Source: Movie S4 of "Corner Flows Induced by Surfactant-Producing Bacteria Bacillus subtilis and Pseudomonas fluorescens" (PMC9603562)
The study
The authors put cultures of soil bacteria that make biosurfactants (soap-like molecules) into transparent chambers of PDMS, a water-repellent silicone standing in for hydrocarbon-coated soil, and film where the liquid goes in the chamber's interior corners.

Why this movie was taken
It compares corners of different sharpness in one chamber. The culture is wild-type Bacillus subtilis (strain 3610, makes surfactin) in M9 medium with glucose, about 700 µL at a starting OD600 of about 0.5, kept at about 37°C. A digital camera views the chamber from the front under blue LED light. The green-yellow colour is fluorescent dye in the medium (fluorescein; the methods also mention 2-NBDG), so it marks the liquid, not individual cells. Labels at the top mark the 30°, 50° and 60° corners, left to right. The white dashed line is probably the initial liquid level, as in a related figure. Scale bar 3 mm. The movie covers 24 h in 144 frames, so about 10 min per frame if evenly spaced; no clock is printed.

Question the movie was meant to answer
Does the position of the liquid change along each corner over time, and does this depend on the corner angle?

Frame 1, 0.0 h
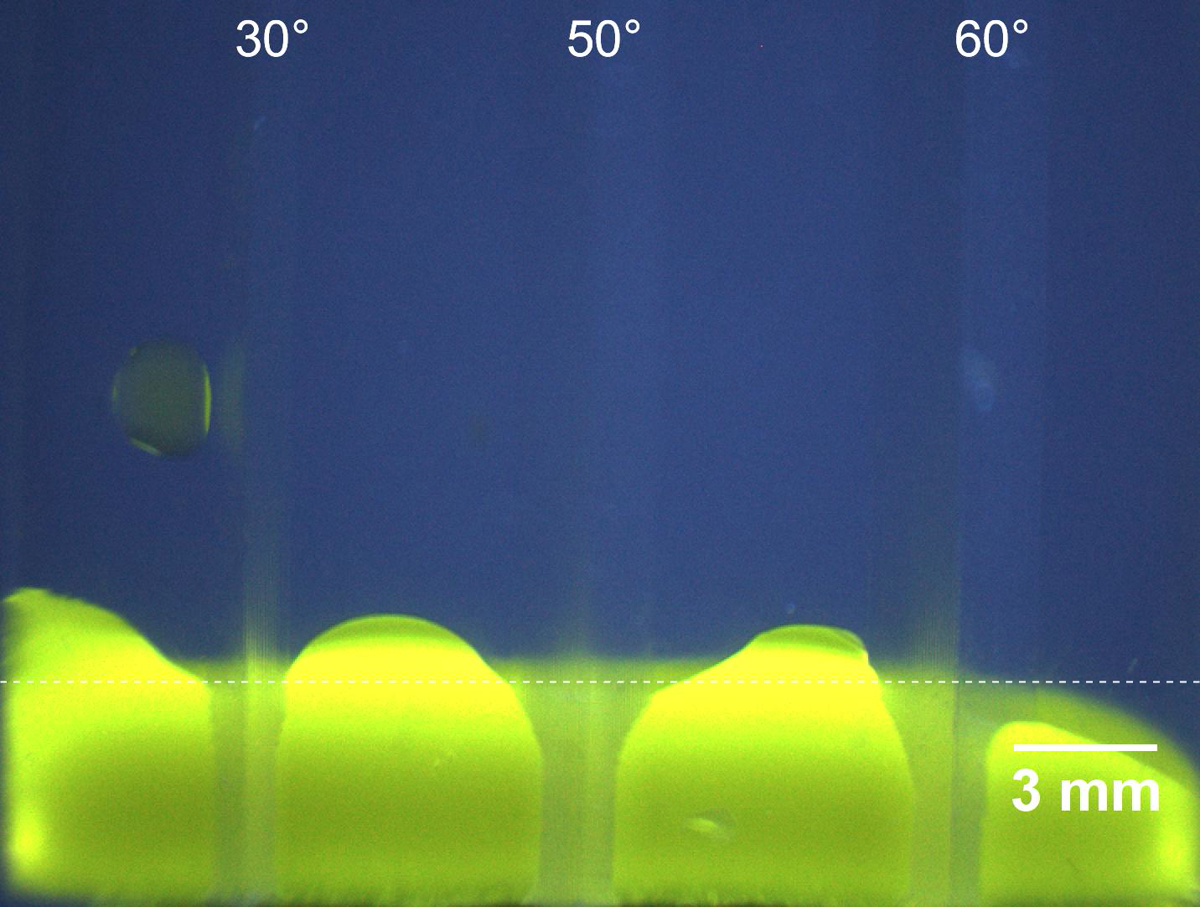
The system is a *Bacillus subtilis* culture that can change how its own medium wets a surface. Strain 3610 makes surfactin, a lipopeptide with a fatty-acid tail on a cyclic seven-residue peptide, assembled by nonribosomal enzymes. In other work, its synthesis is switched on by quorum sensing as cells become dense, and the secreted molecule gathers at air–water and water–solid interfaces, lowering their tension. Clean PDMS repels water (contact angle typically above 90°). Capillary theory predicts that liquid climbs a corner only once its contact angle falls below 90° minus half the corner angle: roughly 75°, 65° and 60° for the 30°, 50° and 60° corners. The experiment therefore asks whether the growing population makes enough surfactant to cross these thresholds, with the sharpest corner the easiest to invade.

For now the culture behaves like a poorly wetting liquid. Dyed medium bulges in convex domes between the corners and draws back from the corner regions, with no distinct liquid finger rising above the dashed line. The faint vertical glow at the 30° corner is probably light guided or scattered by the PDMS. A rounded drop on the wall nearby also fits weak wetting. Dye marks liquid only, so neither cell density nor surfactin can be read directly.

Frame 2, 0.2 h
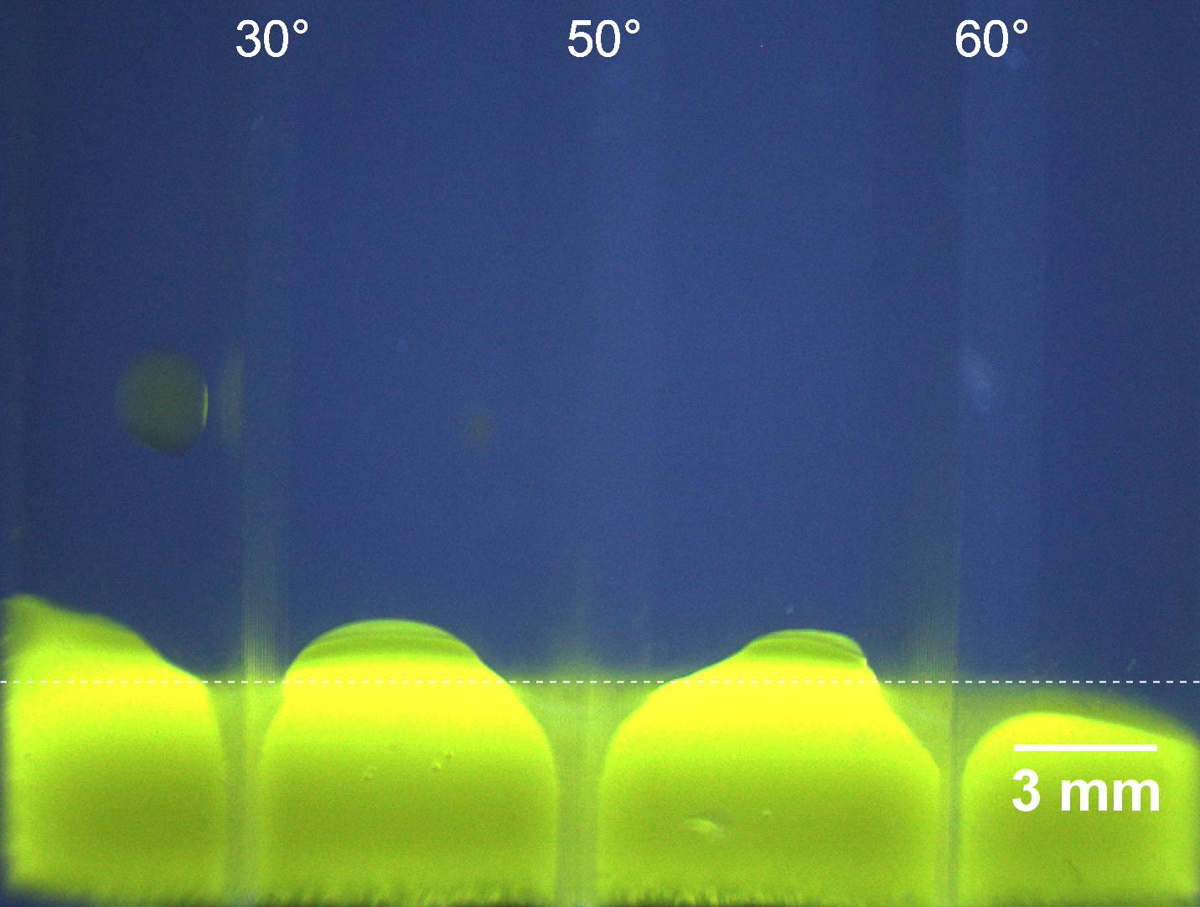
The culture is beginning to wet the PDMS better: within about 10 minutes medium creeps sideways toward all three corners, and the dry-looking gaps shrink from roughly 1.2–1.6 mm to about 0.5–0.9 mm. The 60° gap closes most. The domes between corners sink very slightly, as expected if liquid is being redistributed sideways. No finger rises above the dashed line, so the contact angle is probably still above the climbing thresholds.

This is too quick for much new growth, since *B. subtilis* in glucose minimal medium probably takes about an hour or more to double. Surfactin already carried in the dense inoculum, or made by its cells, could be adsorbing to the air–liquid and PDMS surfaces. Lower surface tension would let the liquid's own weight press it deeper into the corners, most easily where they are wider. Warming or settling after loading could also contribute. However, in a companion movie of a surfactin-deficient mutant, the gap at a 60° corner stays near 1.8 mm for the first 40 minutes, so settling alone looks less likely here, although the chambers and loading differ.

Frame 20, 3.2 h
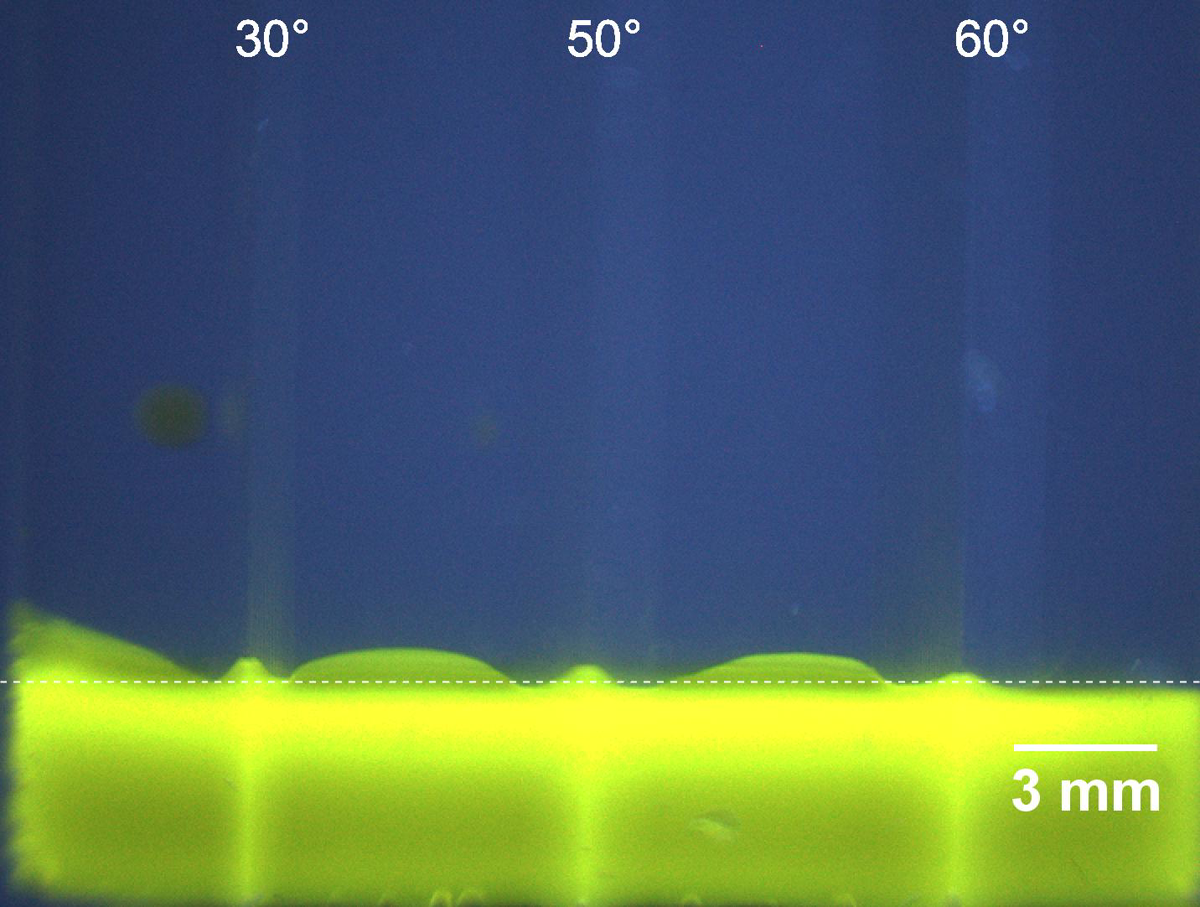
The culture has switched from being held out of the corners to being drawn into them, so its contact angle on PDMS has probably fallen below 90°. Medium closes the 50° and 60° gaps by about 0.5 h and the 30° gap by about 0.7 h, and the surface nearly levels by 1.2–1.7 h. Small peaks then cross the dashed line between about 1.8 and 2.2 h, the 60° peak last, and keep growing slowly. By 3.2 h they stand roughly 0.5, 0.35 and 0.2 mm above it at the 30°, 50° and 60° corners, the ranking expected if sharper corners pull harder.

Accumulating surfactin probably drives this: three hours allows some growth and secretion, and adsorbed lipopeptide would make the PDMS more wettable. Gap closure alone does not prove it. In the companion movie of a surfactin-deficient mutant the 60° gap also closes, though only over about six hours, but no peak follows. The rise into the corners, rather than the filling of the gaps, is therefore the better sign of surfactin. Such short peaks could still be bounded menisci, so the climbing thresholds need not have been crossed. The domes persist as lower, dimmer caps, probably thin liquid pinned to the wall, and the isolated drop shrinks, probably by evaporation.

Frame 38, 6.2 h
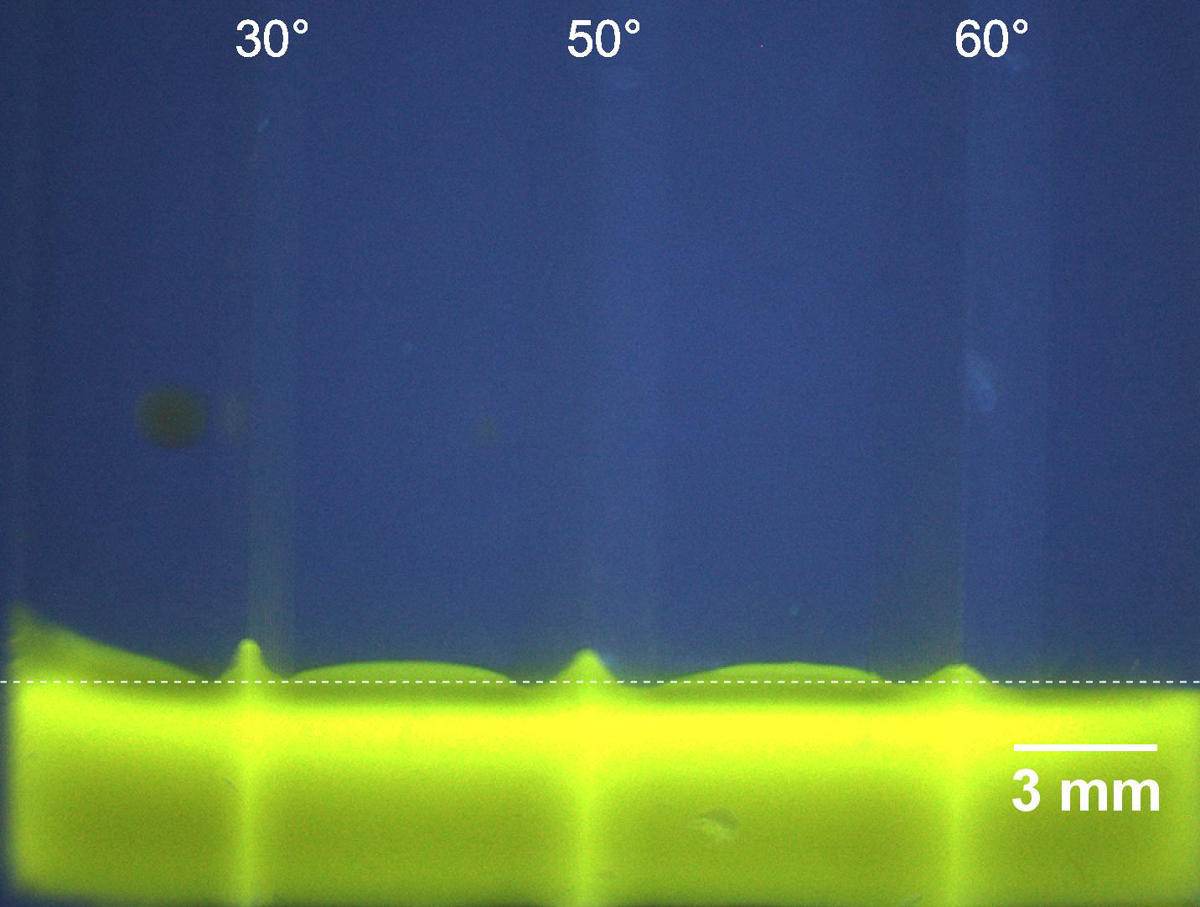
The culture keeps becoming a better wetting liquid, but gradually, with no abrupt switch to climbing. All three corner peaks lengthen slowly over three hours, to about 0.9, 0.65 and 0.4 mm above the dashed line at 30°, 50° and 60°. The ranking holds, and the 30° peak sharpens into a narrow tip with concave flanks, as expected where converging walls pull most strongly.

Lower surface tension alone would weaken capillary lift, so this rise points to a falling contact angle, probably from surfactin adsorbing on the PDMS. Denser cells are probably driving *srfA* expression through ComX–ComA signalling, though neither cells nor surfactin are visible. The ragged liquid margin at the chamber's side also becomes smooth, perhaps as medium fills trapped air pockets.

Meanwhile the bright main surface drops by about 0.2 mm and the wall caps flatten. Evaporation probably contributes and could concentrate surfactin. The peaks are still short enough to be bounded menisci.

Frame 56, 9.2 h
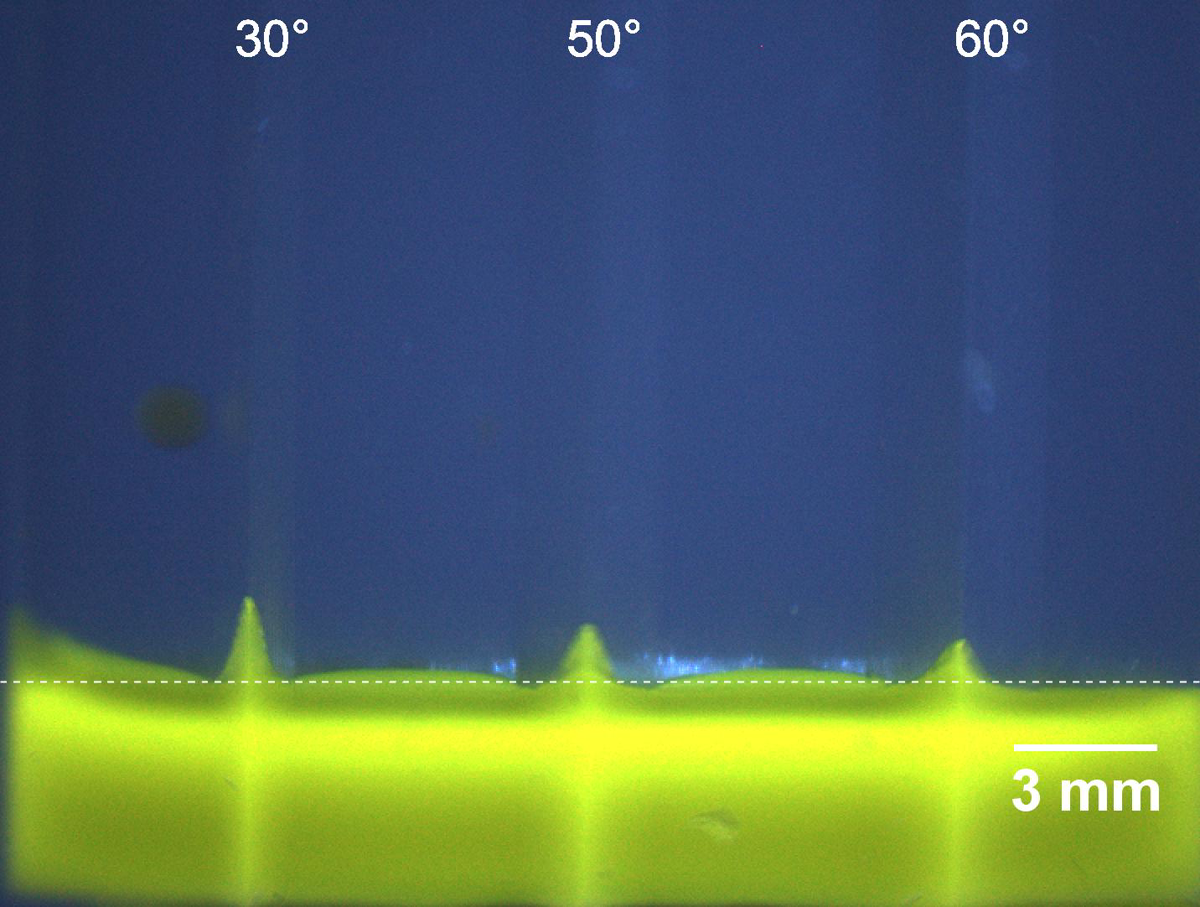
The culture's climb is now speeding up. The 30° peak roughly doubles to about 1.8 mm above the dashed line, its rise quickening from about 0.2 to 0.5 mm per hour. The 50° and 60° peaks also accelerate, to about 1.2 and 0.9 mm, preserving the ranking. Denser cells with stronger *srfA* expression could be releasing surfactin faster. However, theory predicts that corner menisci lengthen steeply as the contact angle nears the climbing threshold, so even steady surfactin accumulation could give this acceleration. The 30° peak is now about one capillary length tall, so neither a bounded meniscus nor true climbing is excluded.

The wall caps flatten further, consistent with better wetting and some evaporation. From about 7 h, streaky material that scatters light but carries little dye appears along the wall just above them, first between 50° and 60°, then between 30° and 50°. Strain 3610 forms surface pellicles in other work, with or without surfactin (PMC7798449), so this could be cells creeping onto the wall. Condensation, a patchy thin film or dried residue could look the same. Similar streaks appear in the companion movie of a surfactin-deficient mutant, so whatever they are, they do not need surfactin.

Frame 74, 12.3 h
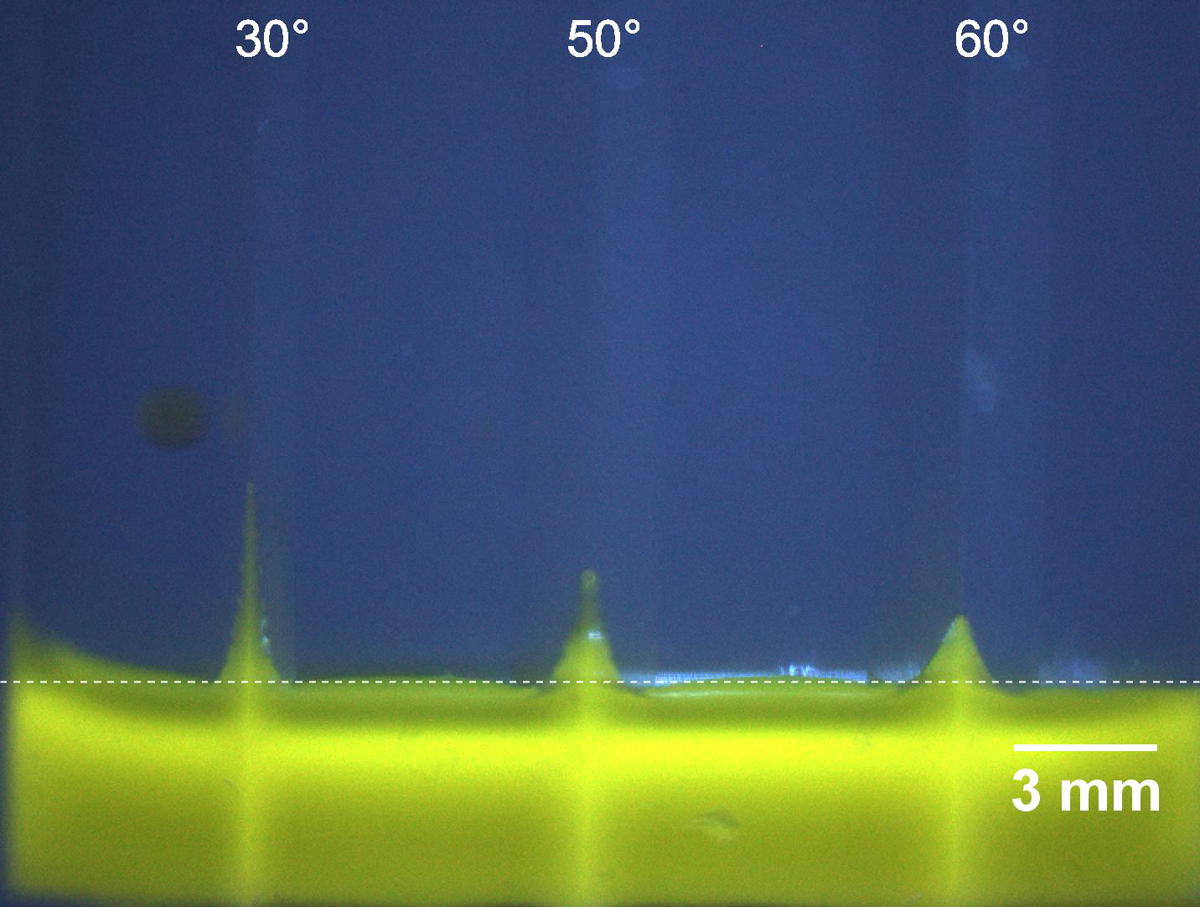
The culture has probably become wetting enough to truly climb the sharpest corner. The 30° peak reaches about 4.2 mm above the dashed line and thins into a faint spike, its rise quickening from about 0.6 to 0.9 mm per hour. That is roughly 1.5–2.4 capillary lengths for plausible surface tensions, so a contact angle below about 75° now seems more likely than a tall bounded meniscus. The 50° peak reaches 2.4 mm, and from about 10.7 h it draws out a narrow neck with a rounded bead riding upward at its tip, perhaps nearing its own threshold. The 60° peak gains only 0.5 mm and stays broad, slowing after about 10.7 h to roughly 0.1 mm per hour.

Capillary flow alone should fill such a corner far faster, so surfactin secretion and adsorption onto PDMS at the front probably set the pace.

The scattering material between 50° and 60° settles with the flattening wall cap, weakening the idea of cells creeping upward there. Bright, dye-poor specks also appear on the corner peaks. Those on the 50° and 60° peaks lie on the curved flanks of the liquid, so reflected lamp light is the simplest reading; cell aggregates or bubbles remain possible.

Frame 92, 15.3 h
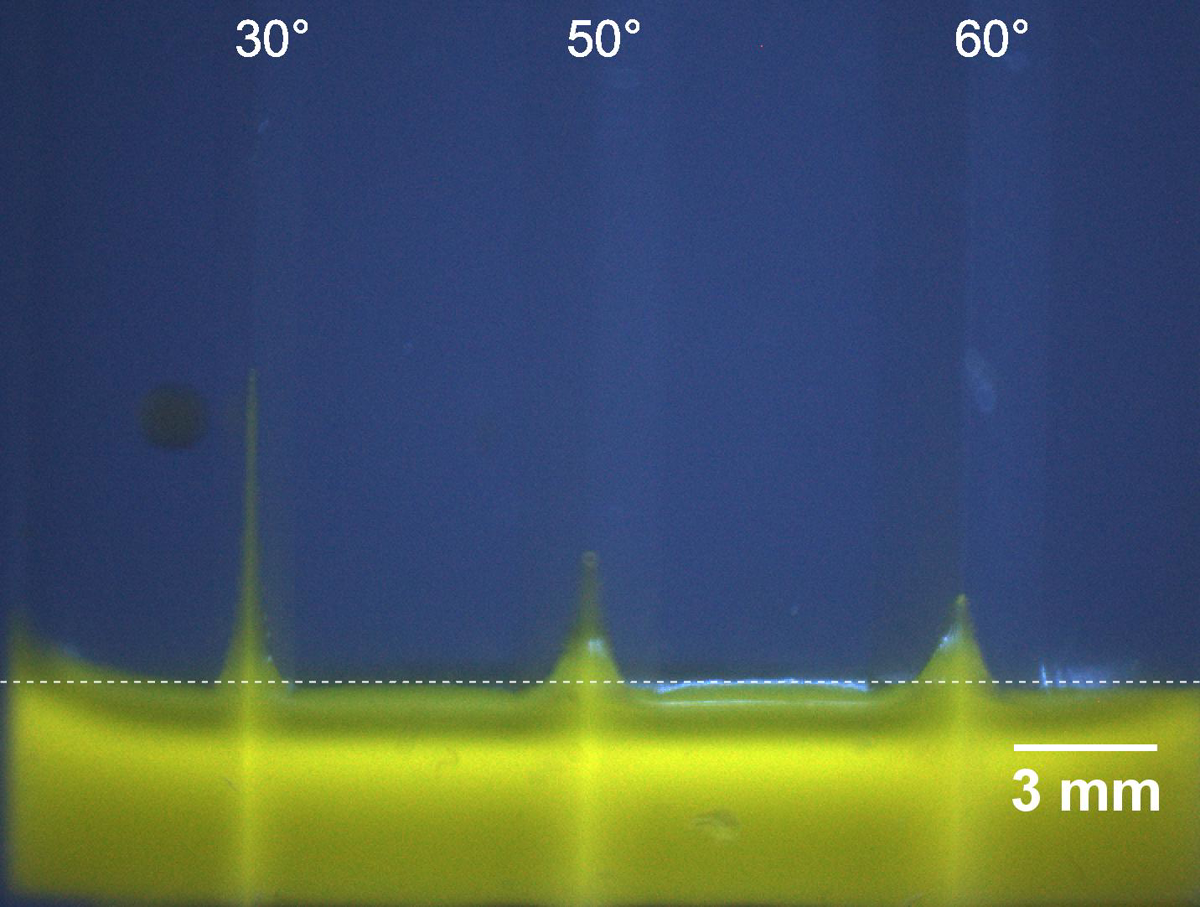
The culture is now truly climbing the 30° corner, though more slowly. The finger lengthens from about 4.2 to 6.6 mm above the dashed line, at roughly 1.1 mm per hour until 13.3 h and about 0.6 mm per hour after. At 2.5–3.8 capillary lengths, a bounded meniscus is hard to sustain, so the contact angle there is probably below 75°. Viscous drag should matter only over seconds to minutes. The slowdown starts abruptly at about 5.3 mm, level with the lower edge of the drying wall drop and of a faint dyed patch beside the corner, so residue or an altered wall there may be holding the front back. Sparse surfactin delivery through a thinning thread, evaporation, or cells entering stationary phase could also contribute.

The 50° peak gains only 0.4 mm to 2.8 mm. It stands almost still near 2.6 mm from about 12.8 to 14.7 h, then steps up by about 0.2 mm with the bead still on its tip. That fits a contact line caught on the wall and released better than a bead that blocks it; the bead could be a bubble, a cell aggregate or simply the rounded end of the liquid. The 60° peak, which had slowed, rises faster again after about 13.8 h, reaching 1.85 mm with a narrow tip, so wetting is probably still improving there. Height still follows sharpness, but recent speed at 50° and 60° does not.

Scattering streaks now sharpen beyond the 60° corner; their identity remains unclear.

